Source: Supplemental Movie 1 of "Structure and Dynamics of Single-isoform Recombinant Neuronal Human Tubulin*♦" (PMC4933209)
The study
The authors make human tubulin of one defined type (α1A/βIII, a neuronal isoform, without post-translational modifications) in insect cells, and examine the structure and in vitro dynamics of microtubules built from it, using the usual mixed tubulin purified from brain as the comparison.

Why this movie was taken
It is a cell-free assay of purified α1A/βIII tubulin (label in the frame) at 9 µM with GTP at 30 °C, in a sealed flow chamber left for 5 min before filming. Stabilised seeds (made with GMPCPP, a GTP analogue) are fixed to the surface and marked blue; which tubulin the seeds are made of is not stated for this movie. Unlabelled microtubules appear grey by dark field (scattered light). Single panel, one frame every 5 s, clock in min:s from 00:00 to 29:55. Scale bar 5 µm. The brain tubulin comparison is a separate movie.

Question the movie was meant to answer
How do microtubules made of this single tubulin isoform behave over time at each end of the seeds, and does their length change?

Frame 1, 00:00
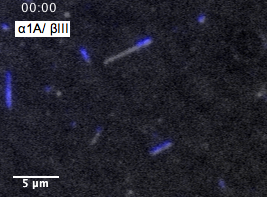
Α1A/βIII tubulin dimers are assembling onto some of the fixed seeds but not visibly onto others. Each dimer carries GTP on its β-subunit, joins a protofilament end, and hydrolyses that GTP after incorporation. The growing end is therefore thought to keep a stabilising GTP-rich cap over a GDP lattice that is prone to come apart. Losing the cap triggers catastrophe, or rapid shortening; regaining growth before reaching the seed is rescue. The GMPCPP seeds hydrolyse their nucleotide very slowly, so they should persist as templates through each cycle. With no motors, associated proteins or tubulin modifications added, the behaviour should come from this one isoform and its conditions.

After the 5 min wait, one seed carries an unlabelled extension of nearly 4 µm from one end, with little or none at the other, and a tiny seed carries one of roughly 1.5 µm. The long seed and several others look bare, so they either have not elongated or have already lost their polymer. In other work plus ends grow faster and usually longer than minus ends, so the long extension is probably a plus end, but a single frame cannot prove polarity or show whether any tip is growing, pausing or shrinking. Following both ends of each seed will.

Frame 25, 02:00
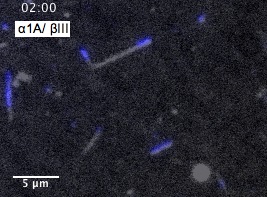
Net addition of α1A/βIII dimers dominates this interval: I see no sustained shortening at any followed end. The longest extension grows from about 4 to just over 5 µm, and the one on the tiny seed from 1.5 to nearly 3 µm. Both average roughly 0.6 µm/min, or some 15–20 dimers per second net for a 13-protofilament lattice. Such similar gains from separate seeds suggest that the shared tubulin concentration sets the rate, with both tips probably keeping their GTP caps.

The long seed begins elongating at one end only after about a minute, reaching roughly 1 µm, so its earlier bareness did not mean it was an inactive template. Templated growth may have to pass an initial assembly barrier, although regrowth after an unseen catastrophe is also possible. The short tilted seed extends too, its tip meeting that of the longest microtubule, so their ends become hard to separate. Opposite ends stay bare or nearly so, consistent with plus-end-biased growth, and one well-resolved seed still lacks clear polymer.

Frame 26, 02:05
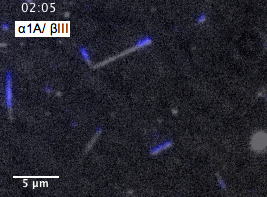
None of the α1A/βIII ends visibly switches state in these 5 s. At the earlier average of about 0.6 µm/min, a growing tip should gain only some 0.05 µm, too little to resolve here, so the steady lengths fit either continued slow growth or a brief pause. They do argue against catastrophe: in other work with purified tubulin, uncapped ends commonly lose polymer at 10 µm/min or more, which would remove nearly 1 µm in this time. The longest microtubule, the one on the tiny seed and the new extension on the long seed all keep their polymer, so their tips probably remain capped.

The small seed near the lower edge also carries a short unlabelled extension, just under 1 µm, from one end. It was already faintly present at 02:00, beside a bright drifting particle whose departure makes it easier to see, so it is not a sudden burst of assembly. The well-resolved bare seed still shows no clear elongation.

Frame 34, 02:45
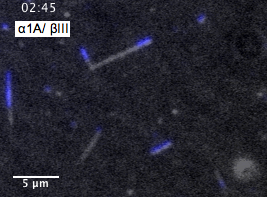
Α1A/βIII dimers keep adding at the ends on the marked seeds that were already growing. The microtubule on the tiny seed and the young one on the long seed each gain roughly 0.5 µm in 40 s, reaching about 3.5 µm and just under 2 µm. The lower small seed's extension also lengthens slightly, to a little over 1 µm. These gains are close to the earlier 0.6 µm/min, so the unchanged lengths over the previous 5 s probably reflected slow growth rather than a pause.

The longest microtubule reaches and probably just passes its meeting point with the tilted seed's polymer. Obstacles can slow growth and promote catastrophe in other work, but its apparent gain of about 0.4 µm is near its earlier rate, so no hindrance is evident, though overlap at the crossing makes the tip hard to read.

The first loss comes at the edge of the field: a microtubule whose seed lies outside it had grown in by nearly 1 µm, is still there at 02:25 and is gone at 02:30. Losing that much in 5 s fits catastrophe, while the followed ends probably stay capped. Opposite seed ends show no clear lengthening, and the well-resolved bare seed still has not elongated, so growth remains strongly one-sided.

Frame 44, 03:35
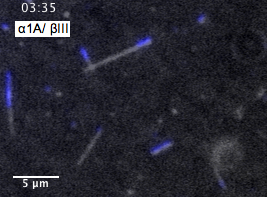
Α1A/βIII dimers continue to add at the followed ends without any visible catastrophe, and the longest microtubule now grows clearly past the tilted seed's polymer. Its tip emerges roughly 0.7 µm beyond the meeting point, along nearly the same line, bringing it to about 6 µm. Its net rate since 02:00 stays near 0.6 µm/min, so the contact caused no measurable delay; the two lattices may simply cross at slightly different heights. The tilted seed's polymer lengthens only slightly, at some 0.2-0.3 µm/min, so it may be a slower kind of end.

Two other ends now add dimers faster than the longest one, and nearly in step. The long seed's extension and the microtubule on the tiny seed each gain about 0.9-1 µm in 50 s, reaching roughly 3 and 4.5 µm, or just over 1 µm/min. Ends sharing one tubulin pool can thus grow at different speeds, and the tiny seed's end grows faster than it did in the first two minutes. Tip structure and random dimer loss probably vary growth around the rate set by concentration.

The lower small seed's extension lengthens slightly, but a drifting out-of-focus particle now obscures its tip. Opposite ends and the well-resolved bare seed still show no clear polymer.

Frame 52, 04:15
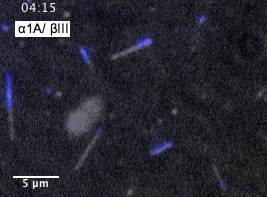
The longest α1A/βIII microtubule has undergone the first catastrophe of a followed end. Its tip makes little headway beyond the crossing until 04:00, draws back to about the crossing by 04:10, then loses roughly 2.5 µm in the last 5 s, leaving about 3 µm on the seed. That is near 30 µm/min, or some 800 dimers per second, far faster than assembly. The GTP cap was probably lost, letting strained GDP protofilaments peel outward. The stall beforehand fits a weakening cap as hydrolysis caught up with addition. Contact with the neighbouring polymer might have contributed, but one event cannot show that.

The tilted seed keeps its faint extension of at least 1 µm, now seen as a separate microtubule. The extensions on the long and tiny seeds each gain about 0.4-0.5 µm, reaching roughly 3.5 and nearly 5 µm. Growth and collapse in the same tubulin pool mean each tip switches on its own, as dynamic instability predicts, rather than the tubulin running out. The longest microtubule's opposite seed end stays unchanged.

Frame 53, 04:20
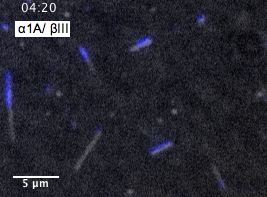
The depolymerising α1A/βIII microtubule keeps losing dimers with no rescue. Its tip retreats another 2.3 µm or so in 5 s, leaving just under 1 µm of polymer on the seed. That is about 27 µm/min, or roughly 700–750 dimers per second, close to the previous interval's rate within measurement error. Such steady loss fits an end peeling through a fairly uniform GDP lattice, without meeting a GTP-rich patch strong enough to restore the cap. This polymer took minutes to build and has largely gone in about 10 s, because loss does not wait for dimers to arrive from solution.

The neighbouring tilted seed's extension persists, as do those on the long, tiny and lower small seeds, with no resolvable length change. Their tips are probably still capped, so the collapse remains confined to one end. Light scattered by the shrinking microtubule's seed persists, as expected while depolymerisation works through the GDP lattice beyond it; the seed marking itself is one still image laid over every frame and cannot report loss. Its opposite end shows no clear change.

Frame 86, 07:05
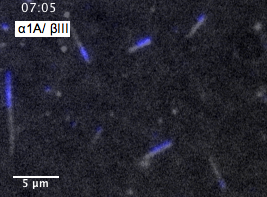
Dynamic instability has spread across the field, with ends growing, collapsing and restarting independently. The longest α1A/βIII microtubule shrinks to its seed by about 04:25 without rescue, stays bare through 06:10, then regrows to nearly 1 µm: the GMPCPP lattice survives as a template, and a slow initial assembly step probably sets the delay.

The tilted seed begins growing from its opposite end by 04:50 and loses its original faint extension, over 1 µm long, within 5 s at 05:10. Its new polymer reaches at least 2 µm, so both ends can assemble. The new end adds about 1.2 µm/min and the lost one had added only 0.2–0.3 µm/min, so the original extension may have been at the minus end, contrary to one-sided growth for this seed.

The tiny seed's microtubule grows to about 7 µm by 06:40, then collapses from 06:50 to roughly 1.4 µm by 07:05, at about 25 µm/min. The long and lower small seeds' extensions continue to about 5 and 2.7 µm. The previously bare upper seed now carries about 2 µm; a particle makes apparent polymer on the lower central seed uncertain.

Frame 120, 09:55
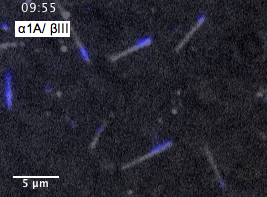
Assembly wins at most ends, but the long seed's α1A/βIII microtubule undergoes catastrophe. Its growth has been slowing, from nearly 1 µm/min in the first minutes to about 0.3 µm/min after 07:05. It is still nearly 6 µm long at 09:35, then loses about 2 µm every 5 s (some 25 µm/min) and has gone by 09:55 with no rescue. Growth slower than its earlier rate might have left a thin GTP cap, as might ageing of the tip. The GMPCPP seed still scatters light as before, so a template probably remains.

The tiny seed's microtubule finishes collapsing by 07:10, then restarts around 08:00 and reaches nearly 2 µm; a faint line at its other end, growing at only some 0.3 µm/min, may be slow minus-end growth.

The formerly longest microtubule regrows to about 3 µm, and the upper and lower central seeds carry about 4 and 3.5 µm, all at roughly 0.7–1 µm/min. The particle's departure confirms the lower central polymer. The tilted seed's polymer now seems to emerge beyond the label, about 5 µm long. Free tubulin therefore remains sufficient for growth while individual ends collapse.

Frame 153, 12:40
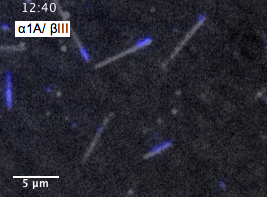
The α1A/βIII microtubules now show two more complete collapses, each in a different setting. The lower central polymer, a little over 4 µm at 10:35, is gone by 10:50, so it shrank at about 20 µm/min. Its seed looks bare for about a minute, then regrows from the same end to about 1 µm, repeating the delay seen after the first catastrophe. The lower small seed's microtubule barely lengthens from its 4–4.5 µm between 10:20 and 12:10, then is almost entirely gone 5 s later: nearly 50 µm/min, the fastest loss so far. That long stall fits a cap wearing thin as dimer addition lagged, though its tip also sits at a faint fixed speck that may have hindered it. The lower central polymer also gained little in its last 15–20 s, too briefly to call a stall.

The formerly longest and upper microtubules meanwhile reach about 5 and 6.5 µm at roughly 0.7–0.8 µm/min, so free tubulin is not exhausted. The tiny seed's polymer hesitates, then extends to about 3.5 µm; its opposite end now carries a clearer extension, supporting assembly at both ends. The long seed stays bare throughout, so an available template does not guarantee prompt regrowth.

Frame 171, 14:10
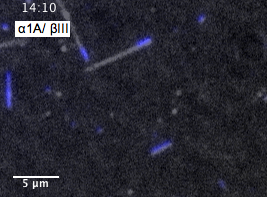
Four α1A/βIII ends collapse within about 45 s, including both ends of one seed. Through 13:25 the upper, lower central and tiny seeds' microtubules hold or add slightly, reaching about 7, 1.4 and 4.3 µm. By 13:40 the lower central extension has gone, and the other two are shortening. By 13:55 the upper polymer has lost its last 5.5–6 µm in at most 15 s, so it shrank at over 20 µm/min, similar to the first collapse.

The tiny seed's longer extension has also gone by 13:55, yet its other end keeps about 1.7 µm until losing it by 14:10. The GMPCPP seed separates the two GDP lattices, so each end probably lost its own cap.

The near-simultaneous starts could be chance or a brief shared disturbance. Tubulin depletion is unlikely: the formerly longest microtubule still grows at about 0.7 µm/min, to roughly 6 µm, and the tilted seed's polymer persists. The long and lower small seeds stay bare.

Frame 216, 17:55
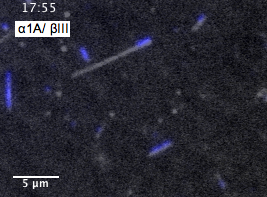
Collapse gives way to restarting. First, the tilted seed's α1A/βIII microtubule, still present at 14:50, loses its visible 5.5 µm or more by 15:15 (at least 13 µm/min), leaving the seed bare. The same end then regrows a stub of about 0.6 µm by 17:20, which vanishes by 17:55.

Assembly also resumes on other emptied seeds. The lower central seed restarts around 15:00 and reaches nearly 2 µm by 17:45, but most is gone by 17:55. So even young, short extensions can lose their caps, here on two seeds almost together. The upper seed starts again around 16:40 and reaches about 1 µm; the tiny seed, at both ends, and the lower small seed carry faint stubs of roughly 0.5–0.8 µm. The waits range from about 1.5 min to over 3 min, and the long seed still has no clear polymer after 8 min, as expected if starting growth is a slow, chance-driven step.

The formerly longest microtubule slows to about 0.3 µm/min from 14:50 to 16:00, then adds at about 0.45 µm/min to reach almost 8 µm, still below its earlier 0.7–0.8: perhaps tip variation, perhaps slightly less active tubulin. Slowing therefore need not lead promptly to catastrophe.

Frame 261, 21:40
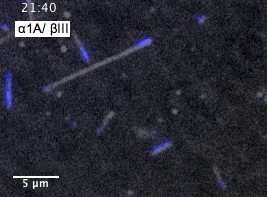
Growth on the longest α1A/βIII microtubule recovers while other ends cycle through loss and restarting. Its polymer adds about 1 µm/min from 18:00 to 21:00, gaining over 3 µm to reach some 11 µm. This weakens the earlier idea that tubulin was becoming less active and points instead to variation at the tip. The tip meets a small fixed seed by about 21:00 and does not clearly pass it, although the seed could mask a small gain.

The upper microtubule grows to nearly 4 µm by 20:25, then collapses between 20:30 and 20:45, at about 20 µm/min. The lower central seed restarts around 19:00, but its stub of about 0.8 µm is lost at 20:30.

The tiny seed grows at both ends: one extension of about 1.5 µm is lost at 19:30, while the opposite end slowly extends to nearly 2 µm, its tip merging with a particle. Each end evidently keeps or loses its own cap.

The tilted seed restarts around 20:00, some 2 min after losing its short stub, from the same end, and reaches at least 1.6 µm. The lower small seed's extension reaches about 1.6 µm at only 0.3 µm/min. The long seed stays bare, now for nearly 12 min.

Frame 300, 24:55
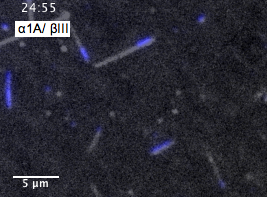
The longest α1A/βIII microtubule undergoes a major catastrophe after outgrowing the small fixed seed. Its tip lies more than 1 µm beyond that seed by 22:10, so the contact was no lasting barrier. It then adds dimers more slowly, about 0.5 µm/min, reaching nearly 13 µm by 24:20. From 24:35 it loses about 2 µm every 5 s (some 23 µm/min), and by 24:55 only some 5.3 µm remain, with no rescue yet. Slow growth may again have left a thin GTP cap. Its opposite seed end begins to elongate around 24:00 and carries about 0.5 µm, so that end can assemble too.

The tiny seed again grows at both ends together. A new extension starts around 21:50 and reaches about 2.5 µm, while the older one at the other end persists to 24:00 and is gone at 24:05, supporting separate caps.

The lower small seed's microtubule lengthens to roughly 3.5 µm, so free tubulin still supports assembly. From its other end a thin polymer appears at 22:00, runs out of the field by about 22:20 and vanishes by 23:20: probably brief growth and catastrophe, though a microtubule entering from outside is possible. The upper seed stays bare, as does the long seed, now for 15 min.

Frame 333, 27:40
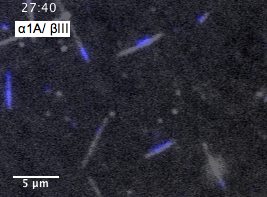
Assembly takes over again once the big catastrophe has run its course. The longest α1A/βIII microtubule loses its remaining 5 µm by 25:15 (about 15 µm/min) with no rescue. Regrowth shows by 25:50, a much shorter wait than most here, and reaches about 2.2 µm at roughly 1 µm/min. The opposite end keeps its stub through the collapse and extends to about 1.4 µm, at only some 0.3 µm/min. Two rates on one seed support the long-growing end being the plus end (with purified brain-type tubulin, plus ends also add about twice as fast; PMC10945504), and confirm that losing one cap spares the other.

The tiny seed's longer extension lengthens to roughly 4 µm, and its other end, bare since 24:05, regrows to about 1.5 µm. The lower central seed restarts with a stub of roughly 0.6 µm. The upper seed restarts too, but from the end opposite its earlier polymer, and slowly, at 0.2–0.3 µm/min. The tilted seed's polymer probably now emerges beyond the label. The lower small seed's reaches about 4.5 µm, still adding only some 0.3 µm/min. Free tubulin is clearly not exhausted, yet the long seed stays bare after nearly 18 min, so it may template poorly rather than simply be unlucky.

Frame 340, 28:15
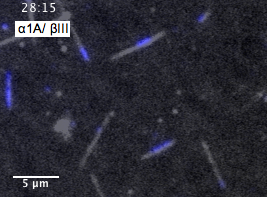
Α1A/βIII assembly continues on several seeds, with no visible catastrophe in these 35 s. The formerly longest microtubule's faster end adds about 0.7 µm, reaching roughly 3 µm. At some 1.2 µm/min this is close to the 1 µm/min it has kept since restarting, given the tip-reading error over so short a gain. Its opposite end advances by 0.2 µm at most, which keeps the two-rate pattern expected of plus and minus ends.

The lower central seed's young stub gains about 0.3–0.5 µm, at a rate comparable with its own earlier growth, so free tubulin still supports brisk growth late in the assay.

The older extensions on the tiny and lower small seeds, about 4–4.5 µm each, barely change. At the 0.3–0.4 µm/min they showed in the last minutes they should gain only some 0.2 µm here, so slow growth and a stall look alike. Neither clearly retracts, so their tips are probably still capped. The upper seed's stub changes little, and the long seed remains bare.

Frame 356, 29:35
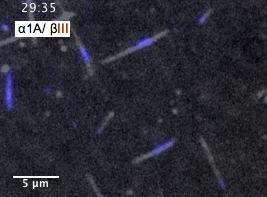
The tiny seed's older α1A/βIII extension undergoes catastrophe while most other ends keep assembling. From about 4.5 µm it is down to roughly 3 µm by 28:30, then loses some 2.4 µm in 10 s (about 14 µm/min) and has gone by 28:45–28:50. The extension at its opposite end stays near 2 µm, again showing that each end holds its own cap.

The lower small seed's polymer, also a slow one, keeps adding to about 5 µm at some 0.4–0.5 µm/min. Slow growth by itself therefore does not foretell collapse, perhaps because what matters is how much of the GTP cap survives.

The formerly longest microtubule gains about 1.1 µm at its faster end and 0.5 µm at the other, keeping the two-rate pattern. The lower central polymer gains at least 1 µm, so both fast ends add roughly 0.8–0.9 µm/min. The upper seed's new extension also lengthens, slowly, to about 1 µm. The faint streak at the tilted seed's bare end appears within 15 s, too fast for assembly and probably a drifting particle. The long seed shows no clear polymer after nearly 20 min.

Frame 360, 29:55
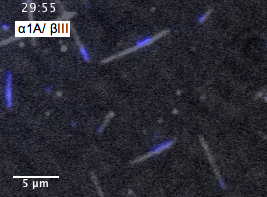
Capped growth prevails in these last 20 s, with no clear catastrophe at any followed α1A/βIII end. The fast ends on the formerly longest and lower central microtubules advance by roughly 0.1–0.3 µm, about what their earlier rates allow; other extensions show no resolvable change. The faint streak at the tilted seed's end disappears within 5 s, supporting a drifting particle. The polymer entering from the lower edge swings sideways by about 0.5 µm, probably thermal bending of a lattice held only at its seed outside the field.

Across the half hour, this single isoform sustains dynamic instability. The faster ends usually add 0.6–1.2 µm/min and the slower ones some 0.2–0.5 µm/min, probably plus and minus ends. Both kinds collapse, at roughly 15–50 µm/min, and in about twenty collapses the polymer was lost to the seed without visible rescue, restarting after variable delays. Ends of one seed switch independently, usually with one favoured. The long seed, bare for about 20 min, remains the exception. How this compares with brain tubulin needs the separate movie.

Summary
GMPCPP seeds template α1A/βIII dimers, which add with GTP and hydrolyse it afterwards. A GTP cap is thought to protect the growing end, and its loss to expose a GDP lattice that peels apart; the cap itself is not visible here. At 00:00 a few seeds carried polymer. Faster ends usually added 0.6–1.2 µm/min and slower ends about 0.2–0.5 µm/min. A microtubule entering from outside the field vanished at 02:30; the first catastrophe of a followed end began around 04:10, when the longest microtubule lost dimers at nearly 30 µm/min, emptied to its seed by 04:25 and later regrew. Ends then cycled independently. The long seed's polymer collapsed by 09:55, and four ends on three seeds collapsed between about 13:30 and 14:10, while another microtubule kept growing. That one reached nearly 13 µm by 24:20, the movie's greatest length, collapsed to its seed by 25:15 and restarted within about 30 s. By 29:55 several seeds carried polymer again. The seeds went on scattering light throughout (their marking is a still image, so it cannot report loss), and renewed growth showed that assembly-competent tubulin remained.

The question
Yes, length changes: α1A/βIII microtubules show dynamic instability at both seed ends. Each end grows slowly, then collapses at roughly 15–50 µm/min, tens of times faster; in about twenty collapses the polymer was lost to the seed without visible rescue, and growth often restarted after a variable delay. Usually one end dominates: 03:35 shows one-sided growth, 12:40 the tiny seed elongated at both ends, and 29:55 the formerly longest microtubule with about 4.5 µm on one side and 2 µm on the other, grown at about 1 and 0.3 µm/min. Slow ends collapse too: the tiny seed's slower end at 14:10 and 24:05, and the tilted seed's at 05:10. The movie answers clearly that both ends are dynamic, but only partly overall: polarity is unmarked, so plus and minus ends are inferred from rate, and few events support reliable frequencies.

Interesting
1. The long seed grew nearly 6 µm, then stayed bare for about 20 min while its neighbours restarted, several within 1–3 min. Its end may be damaged or blocked, or restarting may simply be improbable. The bareness is clear, the cause uncertain. Exchange in fresh tubulin and measure restart delays on many seeds.

2. Growth often slowed before catastrophe (04:00, 09:30, 12:10), yet the longest microtubule slowed to 0.3–0.45 µm/min from 14:50 to 17:55 and then recovered to about 1 µm/min. Cap size may fluctuate, with collapse only below some threshold, as EB-cap measurements suggest (PMC4829430). I am moderately confident of the slowing, but not that it predicts collapse. Track tips at higher frame rate with EB protein as a cap reporter, accounting for its own effect on dynamics.

3. The favoured end can change: the upper seed carried polymer on one side at 12:40 and the opposite side at 29:55, and the tilted seed also switched. On both, the two ends grew at clearly different speeds (0.6–1.2 against 0.2–0.3 µm/min), so slow restarting at the plus end could leave minus-end growth conspicuous. The switch is clear, the polarity a guess. Use polarity-marked seeds or a plus-end-directed kinesin to identify each end.

